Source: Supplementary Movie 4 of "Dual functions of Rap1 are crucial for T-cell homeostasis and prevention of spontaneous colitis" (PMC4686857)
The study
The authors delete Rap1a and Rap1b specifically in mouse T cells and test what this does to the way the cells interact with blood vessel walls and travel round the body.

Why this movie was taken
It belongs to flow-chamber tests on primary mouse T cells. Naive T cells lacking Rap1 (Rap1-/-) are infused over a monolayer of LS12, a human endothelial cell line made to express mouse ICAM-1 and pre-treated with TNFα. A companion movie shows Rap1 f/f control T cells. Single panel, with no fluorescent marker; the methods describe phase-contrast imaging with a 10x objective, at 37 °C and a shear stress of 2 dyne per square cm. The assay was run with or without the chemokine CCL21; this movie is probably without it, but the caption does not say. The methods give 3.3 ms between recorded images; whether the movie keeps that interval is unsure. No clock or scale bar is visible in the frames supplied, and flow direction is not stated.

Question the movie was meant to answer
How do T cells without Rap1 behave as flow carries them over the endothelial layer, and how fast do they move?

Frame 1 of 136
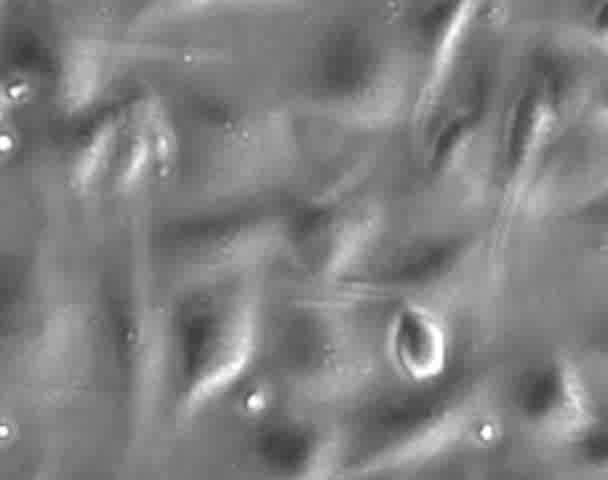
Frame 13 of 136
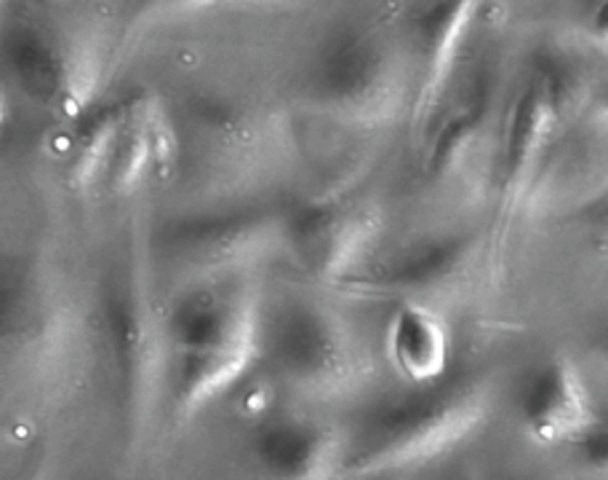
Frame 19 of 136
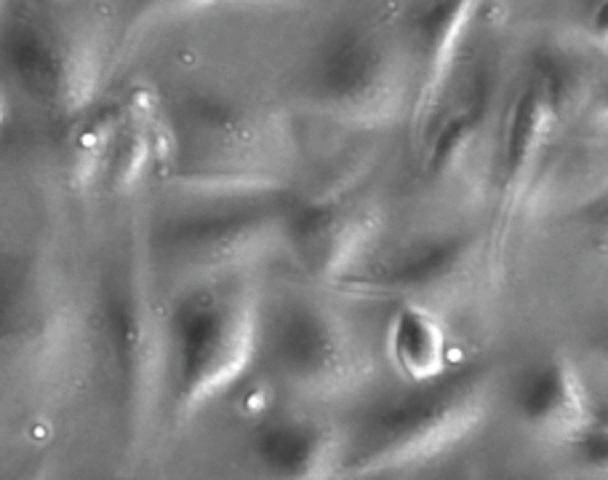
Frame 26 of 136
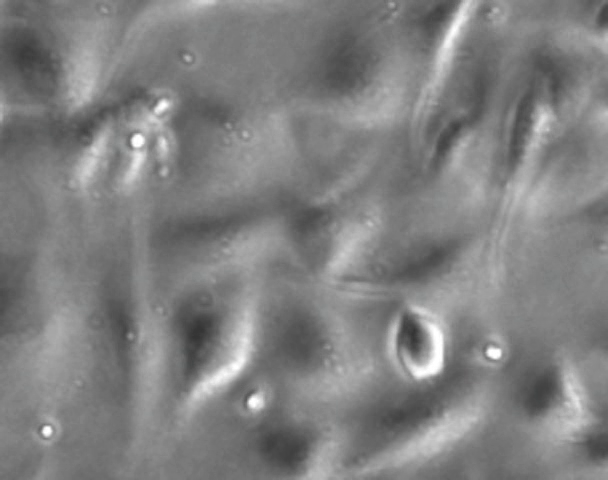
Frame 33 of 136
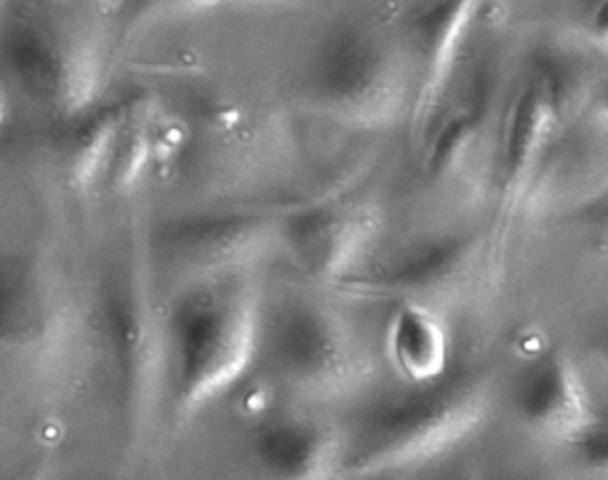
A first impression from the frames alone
The only captures from free flow seen in view happen at the rounded cell; other rollers arrive already rolling. Free cells cross the flat layer throughout without attaching. In the frames and notes, first captures appear only beside the large rounded cell (about frames 13-16 and 74-79). The other rollers are present at the start or enter view already rolling, and the frame 79-83 catch is of a cell that was rolling just before. The first captured cell came in at about six diameters per frame, a speed at which others pass uncaught, so collision rather than a slow near-wall path may have started its capture. Capture may therefore be limited by being brought to the wall, while rolling is limited by bond lifetime. A rounded endothelial cell could act as a capture site that feeds downstream rolling. Streaks just downstream of it in frames 128 and 132 suggest that not every cell in its lane is caught, perhaps because some pass above it.

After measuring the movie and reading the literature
T-cell captures beside a rounded cell: mostly ordinary
In this short film both of the free-flowing T cells seen being caught were caught at one rounded cell, but they were only 2 of 9 tracked cells in its path, and the control film of the same spot shows its one catch elsewhere, so slow travel close to the wall is as good an explanation.

The tests that would settle this (blocked receptors, inert beads, measured heights) cannot be run on these movies, and the counts that can be made do not support a special role for the rounded cell.

T cells carried by flow must touch the vessel lining before they can roll. The first reader saw that in this film of Rap1-null naive T cells fresh captures occur only at one large rounded cell, and proposed that such cells limit capture and feed downstream rolling.

The sighting holds for this film: 2 of 2 in-field captures are there. The first cell came at about 100 px per frame, stopped on the downstream edge and moved on slowly to the edge of the field. The second met the lower flank, crept round it, sped up and left. So 1 of 2 fed downstream rolling.

The wider reading does not hold. The second cell approached at 48 px per frame, the slowest linked, so a near-wall path suffices. Only 2 of 9 linked cells in the body's lane were caught, against 0 of 14 elsewhere (p=0.14); among slow cells it was 2 of 5 against 0 of 3 (p=0.46). Two rollers re-tethered away from the body, one on plain floor and one at a ridge. The control film shows the same field and body. Its single capture, at 64 px per frame, is on an elongated cell's ridge, and none is at the body. That zero is weak: those cells have Rap1 and no slow one was linked hitting the body.

Approach speed separates captures better: 3 of 11 slow cells were caught and 0 of 25 faster ones (p=0.023), though the cut-off was set afterwards and genotypes were pooled. Against my reading, 8 of 11 slow cells were not caught, the first capture was among the faster of the slow group, and all 3 first captures were at raised-looking structures, none on featureless floor. A role for relief in general therefore stays open.

The nearest paper opened reports that tumour cells are caught on the downstream side of an adherent neutrophil and points to contact time and lower drag (PMC3281875). The source paper plots interaction frequency and rolling velocity, with L-selectin blockade abolishing interactions, but not where capture begins.

I judge ordinary near-wall tethering, sometimes helped by contact with a protruding cell, about 75% likely. What is left as new is one clear event in one field.

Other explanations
1) Rounded cell as a special capture site that limits tethering. For: 2 of 2 main-movie captures, 2 of 9 lane cells against 0 of 14. Against: p=0.14 and p=0.46 at matched speed; 3 slow lane cells pass uncaught; Movie 3's capture is elsewhere. About 10%.
2) Any raised structure, rounded or ridged, brings near-wall cells into contact. For: 3 of 3 first captures and 1 of 2 re-tethers examined. Against: heights unmeasured; phase brightness is not height; Movie 2 slowing events are not at the large rounded bodies, though that monolayer has relief everywhere. About 20%; overlaps with the best reading.
3) Pure flow trapping without adhesion. For: B lingers in the lee, then gradually speeds up. Against: A continued slowly for about 25 further frames, far downstream. About 15% for B, low for A. Untested.
4) Sticky or dying rounded cell. No marker; untested; about 5%.
5) Tracking or frame artefact. Visible in raw frames; below 2%.

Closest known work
PMC3281875 (opened, passages): states that moving tumour cells tend to be captured by an adherent neutrophil on its downstream side, not upstream or lateral, and relates this to contact time and reduced drag. Same: attachment in the lee of a protruding cell under flow (cell A). Different: melanoma cells and an adherent neutrophil, not naive T cells and a rounded endothelial cell. 
PMC4928115 and PMC4474963 (abstracts in a check only, not opened): neutrophil micro-jumps after tether breaks; simulated neutrophil tethering with initial position varied. 
Left as new: only the particular pairing of naive Rap1-null T cells with a rounded endothelial cell, resting on one clear event. Searches found no paper on that pairing; they match titles and abstracts in open papers only.

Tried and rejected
Tests that did not support the finding: lane against elsewhere (p=0.14, 0.11) and at matched speed (p=0.46; pooled 0.55). Streak linking misses faint, out-of-focus cells and splits tracks at the body, so rates cover linked cells only. Slow-object tracking breaks one roller into pieces, so its Movie 2 mid-field starts were not counted; the two checked by eye are gradual slowing of cells, perhaps already near-wall, and are not clean captures from fast flow. Conversion to micrometres per second was dropped: scale and frame interval unknown. The roller at lower right in frame 1 has no known origin.

